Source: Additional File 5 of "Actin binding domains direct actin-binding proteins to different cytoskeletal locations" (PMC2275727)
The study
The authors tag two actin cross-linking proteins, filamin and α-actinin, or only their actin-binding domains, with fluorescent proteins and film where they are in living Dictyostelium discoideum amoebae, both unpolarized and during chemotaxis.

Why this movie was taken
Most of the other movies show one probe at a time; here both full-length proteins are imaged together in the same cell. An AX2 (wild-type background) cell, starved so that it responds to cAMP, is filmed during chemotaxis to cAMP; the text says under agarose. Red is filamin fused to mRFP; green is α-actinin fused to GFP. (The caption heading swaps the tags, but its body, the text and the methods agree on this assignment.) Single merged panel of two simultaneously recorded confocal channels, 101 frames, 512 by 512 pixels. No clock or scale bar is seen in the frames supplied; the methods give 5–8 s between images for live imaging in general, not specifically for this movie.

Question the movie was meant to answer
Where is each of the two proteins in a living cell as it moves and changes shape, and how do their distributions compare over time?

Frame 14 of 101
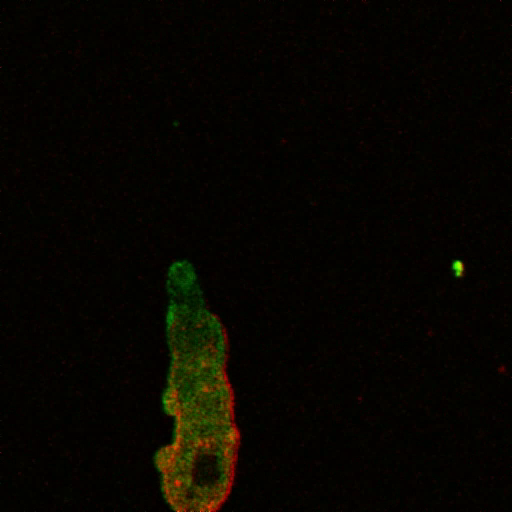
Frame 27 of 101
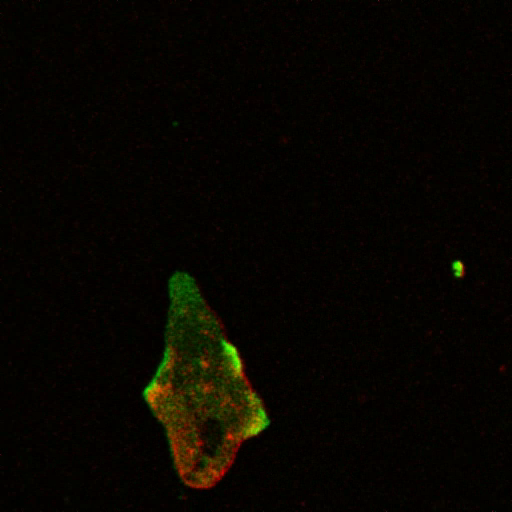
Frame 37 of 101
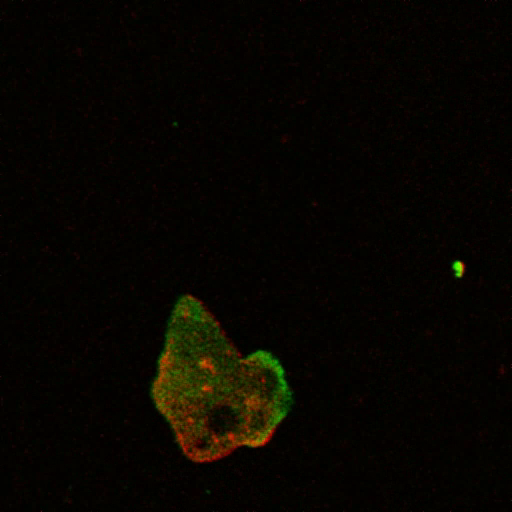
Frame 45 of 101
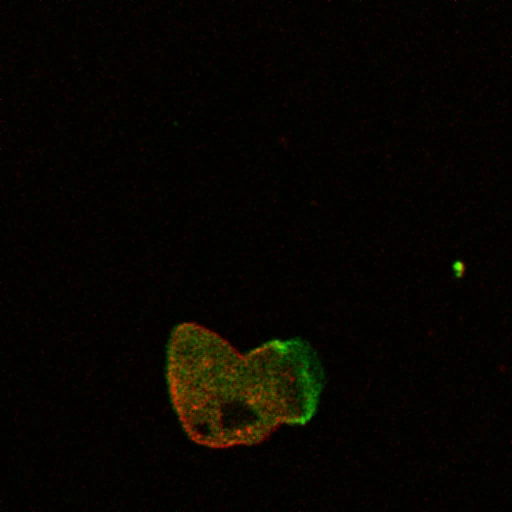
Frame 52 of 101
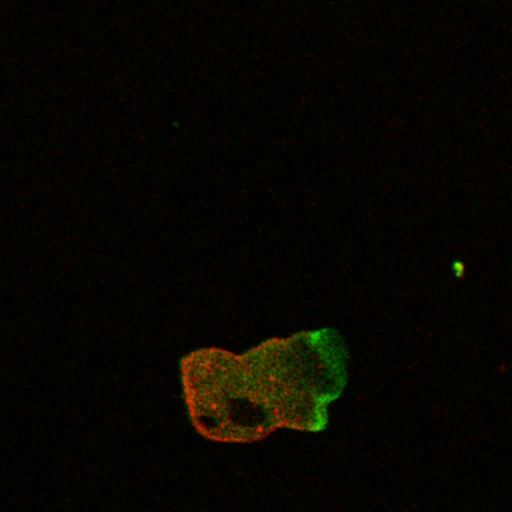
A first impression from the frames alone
The α-actinin-to-filamin delay differs greatly between stopped protrusions, so it is not a simple clock. The first pseudopod stalls with α-actinin rising from about frame 9, yet its tip gains filamin only around frames 37–40, when it is shortening and a new front has opened. The small lobe gains filamin within about three frames of stopping. Inference: filamin arrival may follow a switch to a retracting or contractile state, or loss of front signalling, not actin age or arrest alone.

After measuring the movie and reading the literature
Stopped pseudopods gain filamin after very different delays
In one crawling amoeba, six stopped protrusions took from about 1 to 29 movie frames to gain the cross-linker filamin; the wait was longer where the tip was farther from filamin-rich cell body, and filamin did not have to wait for retraction.

This is one cell in one movie, without a reporter for front signalling or myosin, so no cause is tested.

The chemotaxing Dictyostelium cell stops, abandons its old leading pseudopod and turns. The first reader saw that the old tip gained filamin long after α-actinin rose, while a later small lobe gained it almost at once. That is correct. The pseudopod stops by frame 8, α-actinin rises from frame 9 and peaks at 20, and filamin reaches half the cell mean at 36-37. The lobe stops at 56-57 and passes half at 58. Counted from α-actinin's rise the difference is smaller, about 23 frames against at least 12. Four further protrusions lie in between, at 2 to 12 frames. A fixed clock from the stop therefore fails in this cell.

The proposed link to retraction holds only in part. In 3 of 6 protrusions, including the first pseudopod, retraction precedes or coincides with half-filling. In the other 3, filamin fills before retraction or with almost none. Loss of front signalling remains untested.

What orders the delays is distance: in 6 of 6, the farther the tip lay from filamin-rich cell body at the stop, the longer the wait (rank correlation 0.94-1.0 across settings). In the first pseudopod the filamin zone advances almost 2 px per frame while the tip stands still and body puncta stay fixed. Then the retreating tip meets it.

Several measurements weaken this reading. Gradual narrowing with a fixed tip is seen in only 3 of 6. The lobe keeps a small gap for several frames and then closes it abruptly, like a local switch. In the first pseudopod, the middle stops brightening around frames 22-28 while the tip side brightens after retraction begins. Delay also follows the size of the filamin-poor area (0.90) and falls with α-actinin level at the stop (-0.93), so distance cannot be separated from size or maturity. The right finger falls where image brightness drops. I give filling from the base 0.45 and a maturity clock 0.25.

The source paper shows this cell in Figure 9 and describes complementary localization, a former front weak in filamin and a filamin cortex that re-forms as protrusions mature; I found no timing. Its other movies cannot test it. Related papers place myosin II at retracting pseudopod tips and suggest filamin may prefer similar filaments. What is left as new is a timing detail in one cell. Many stall-aligned protrusions, with filamin, myosin II and a Ras reporter, would decide.

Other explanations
1) Maturity/age clock counted from α-actinin accumulation, 0.25. For: protrusions with more α-actinin at stall fill sooner (rho -0.93, n=6); contrast from α-actinin rise is only about 23 versus >=12. Against: α-actinin peak-to-filamin-half still runs 1 to 17 frames. A fixed clock from stall is excluded in this cell (1-2 to 28-29 frames).
2) Retraction/contractile switch, 0.15 as the general rule. For: in 3 of 6 (first pseudopod, top spike, right finger) retraction precedes or coincides with half-filling; first-tip onset (25) follows retraction onset (23), and filamin tracks tip position (r=0.98, a check, both trends). Against: in 3 of 6 (small lobe, second lobe, right bump) filamin fills before, or with at most 1 px of, retraction. Contraction without visible retraction is untested.
3) Loss of front signalling or opening of a new front, 0.1. Fits the first pseudopod: side bumps grow at about 17-30 before the tip fills. No reporter; not testable here, and may act together with filling.
4) Optics/display, <0.05. α-Actinin is readily seen (0.4-1.65) where filamin is <0.1.

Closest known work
Nearest, opened: PMC2275727 (source). Same cell and proteins; gives complementary places, a re-forming filamin cortex and macropinosome residence (filamin 71 s, α-actinin 38 s). Left as new: the spread of delays in stalled protrusions, filling without retraction in 3 of 6, and the delay-distance order in one cell.
PMC3192770 (opened, passages): myosin II sits at the rear and tips of retracting pseudopods; filamin's ABD may share its preference for certain actin filaments; no filamin kinetics.
PMC6449030 (opened, passages): talin A and myosin II accumulate in retracting aspirated lobes, talin B does not; tip signal plotted with lobe length, but imposed deformation and other proteins.
PMC7725310 (opened, passages): pseudopod STOP depends mainly on size; not filamin filling.
PMC8415421 (opened, passages): filamin and α-actinin in shear-flow response; nothing on stalled protrusions in what I read.
PMC3808352 (abstract only): filamin-A and neutrophil uropod retraction.
Seven searches showed no closer title or abstract.

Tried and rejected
Retraction as a necessary trigger: rejected for 3 of 6. Fixed delay from stall: rejected in this cell. Forward sliding of contents: argued against by fixed puncta. Repeated frames and early bleaching: not found before frame 81. Separating distance from size or maturity: tried, failed. First debris crop in a check missed the debris; repeated in a check. Frame 101 mis-segmented, unused. S3 did not decode.

